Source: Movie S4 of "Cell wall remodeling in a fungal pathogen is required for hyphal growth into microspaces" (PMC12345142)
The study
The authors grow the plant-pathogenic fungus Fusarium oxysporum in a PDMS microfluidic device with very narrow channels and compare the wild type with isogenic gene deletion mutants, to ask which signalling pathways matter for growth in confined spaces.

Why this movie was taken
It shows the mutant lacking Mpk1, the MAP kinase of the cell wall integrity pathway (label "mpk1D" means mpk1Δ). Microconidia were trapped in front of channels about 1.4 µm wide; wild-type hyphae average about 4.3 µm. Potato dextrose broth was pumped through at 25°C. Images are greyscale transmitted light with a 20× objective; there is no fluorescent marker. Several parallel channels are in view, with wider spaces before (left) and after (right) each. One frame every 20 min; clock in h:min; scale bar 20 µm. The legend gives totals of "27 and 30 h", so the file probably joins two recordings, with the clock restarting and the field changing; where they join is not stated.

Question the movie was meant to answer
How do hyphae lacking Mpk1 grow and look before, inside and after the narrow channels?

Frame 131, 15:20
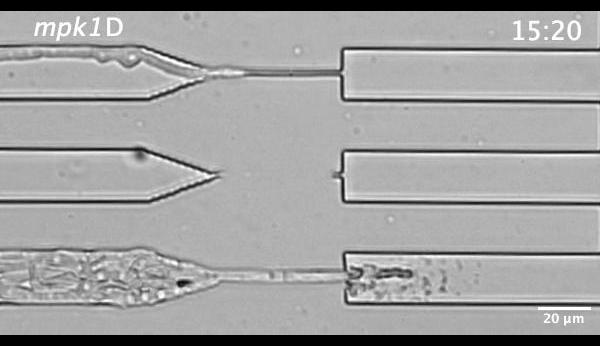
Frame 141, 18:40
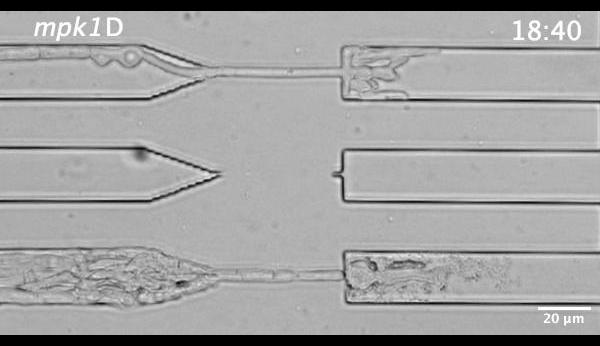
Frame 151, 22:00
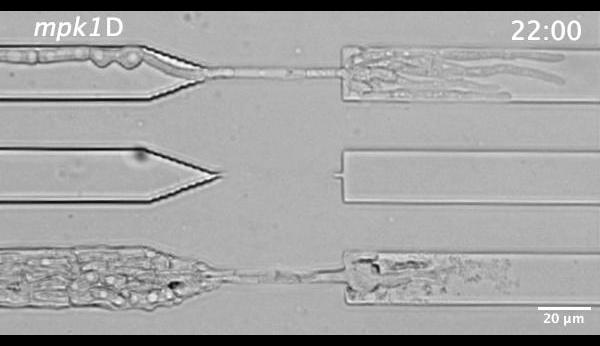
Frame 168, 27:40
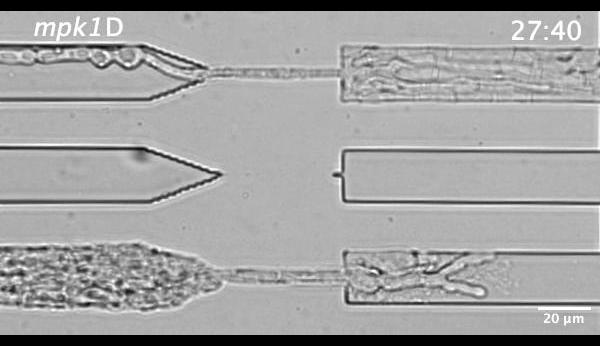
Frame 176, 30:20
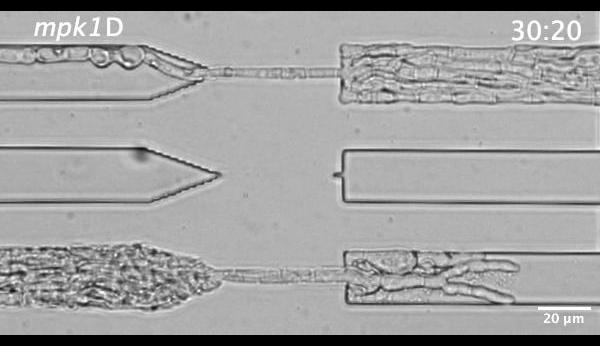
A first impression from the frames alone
A later hypha seems to grow inside the burst hypha's empty wall and forks where the old apex had split. Frames: the second outgrowth's apex shows two points at 17:20 and bursts by 17:40. The third outgrowth fills the old bulb outline by 20:40, follows the same tube outline to about 35 µm by 24:00, and splits about 40 µm out by 24:40, at the old split site. Inference: the dead wall serves as a sleeve that guides and perhaps mechanically supports a weak-walled successor, which then survives. Growth of a hypha within another is known in filamentous fungi, but rescue of a wall-integrity mutant by its own remains is not explained by the background. One case only.

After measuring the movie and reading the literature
New hypha regrows along its burst predecessor's shell
In one of two bursts seen, after a fungal thread with a defective wall-repair pathway burst, a new thread grew out along the outline of the empty shell and forked where the old tip had split, but nothing shows that the shell kept the new thread alive.

Two limits come first. Whether one wall lies inside the other needs two wall dyes with confocal imaging, or electron microscopy; this 2-D transmitted-light movie cannot show it. Whether the shell helps survival needs matched hyphae inside and outside shells; there is one inside case.

The observation holds, for 1 of 2 burst hyphae. In the lower exit of the second recording a hypha without Mpk1 bursts at frames 102-103 and leaves a shrivelled tube. A second outgrowth pushes that tube aside without entering it, swells into a bulb, sends out a tube and shows a two-pronged tip at 17:20. By 17:40 contrast is gone, new debris lies ahead and a faint outline remains.

In the channel, material is lost back to near a septum that was visible before the burst. A narrower front starts there, crosses the emptied stretch and enters the old bulb about two hours later. It fills the bulb, then follows the tube. At frame 155 two faint ghost lines run on ahead of the tip. The front is 35 µm out at 24:00 and forks at 36-38 µm by 24:40, where the earlier tip had split.

The lower wall of the dead tube in life and of its successor differ by 0.41 µm RMS, about one pixel (r=0.89; best shifted control 0.76). Not every measurement is as good: one frame pair barely beats its control, the upper wall is off by 0.7-1.15 µm against earlier frames, and patch correlation disappears after frame 162.

The best reading is intrahyphal regrowth: a septum survives and the cell behind it grows through its dead neighbour. Refilling of a surviving tube does not fit the lost contents and the travelling front. Growth inside the shell is likely (about 80%) but inferred.

The rescue idea is not supported. Both fork tips grow bare beyond the ghost for about five hours; a sister lobe outside the tube survives; at least four tips of the same mutant at the upper exit grow on with no ghost. The shell may have set path and fork in this case, but there is one fork in a mutant that branches often after the exit.

Sampled frames of five other movies gave no comparable burst. I found no mention of bursting or regrowth in the paper's text or in Figures 1, 3 and S1; Figures 2, 4 and 5 were read only as legends. Intrahyphal hyphae are already reported by electron microscopy in the orthologous CpSlt2-null mutant of Cryphonectria parasitica. What remains is one live sequence from burst to regrowth with one reused fork: a new case of a known kind.

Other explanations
1) The original tube survived and refilled: about 5%. Against: contrast is lost at frame 138 with debris, the channel empties back to near the septum, and a front re-enters channel, bulb and tube in order over 6-7 h.
2) The new tube ran beside or over the ghost: about 15%. For: depth is unresolved, the upper wall differs by 0.7-1.15 µm from earlier frames, and outgrowth 2 pushed ghost 1 aside. Against: the lower wall agrees within 0.4-0.7 µm and the ghost lines lead straight into the tip at frame 155.
3) Grown inside, but the fork coincides by chance, since mpk1Δ branches often after the exit (paper): about 30% for the fork alone. For: one fork only. Against: upper and lower prongs reappear close to the old split.
4) Focus or registration artefact: under 2%. Focus does vary, but drift is about 1 px and the sequence spans tens of frames.

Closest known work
PMC5567307 (opened at its intrahyphal passages): the null mutant of the orthologous MAP kinase CpSlt2 in Cryphonectria parasitica shows intrahyphal hyphae ('cell-within-a-cell') by TEM, with less electron-dense material in the outer cells. Same: same kinase pathway and, if the inference here is right, the same structure. Left as new: a live burst-to-regrowth sequence in Fusarium oxysporum and one reuse of a fork position. In the other direction, TEM there proves nesting, which this movie cannot.
Not opened (search results only): PMC5519613 (A. niger compartments keep growing after dissection), PMC11069582 and PMC13321839 (echinocandin tip lysis in A. fumigatus; regrowth inside shells not checked), PMC5745230 (Woronin-body sealing).
From memory only, not tested: intrahyphal hyphae in class V chitin synthase mutants of Aspergillus and Fusarium.

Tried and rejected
- A per-column wall minimum jumped to neighbouring debris and gave weak correlations (r 0.50-0.85); replaced by a dynamic-programming trace with a shifted-outline null, which also has one near-null pair.
- Patch correlation falls during filling and is gone after frame 162; supporting evidence for frames 139-155 only.
- Sampled frames of five other movies for bursts and refilling. ck1Δ exits show stalled tips with a new hypha alongside; chs5Δ stubs change refraction and stall. Neither is regrowth in a shell.
- Rescue by the shell: not testable as a comparison (1 case inside), and tips outside also survive. Rejected as a supported claim.

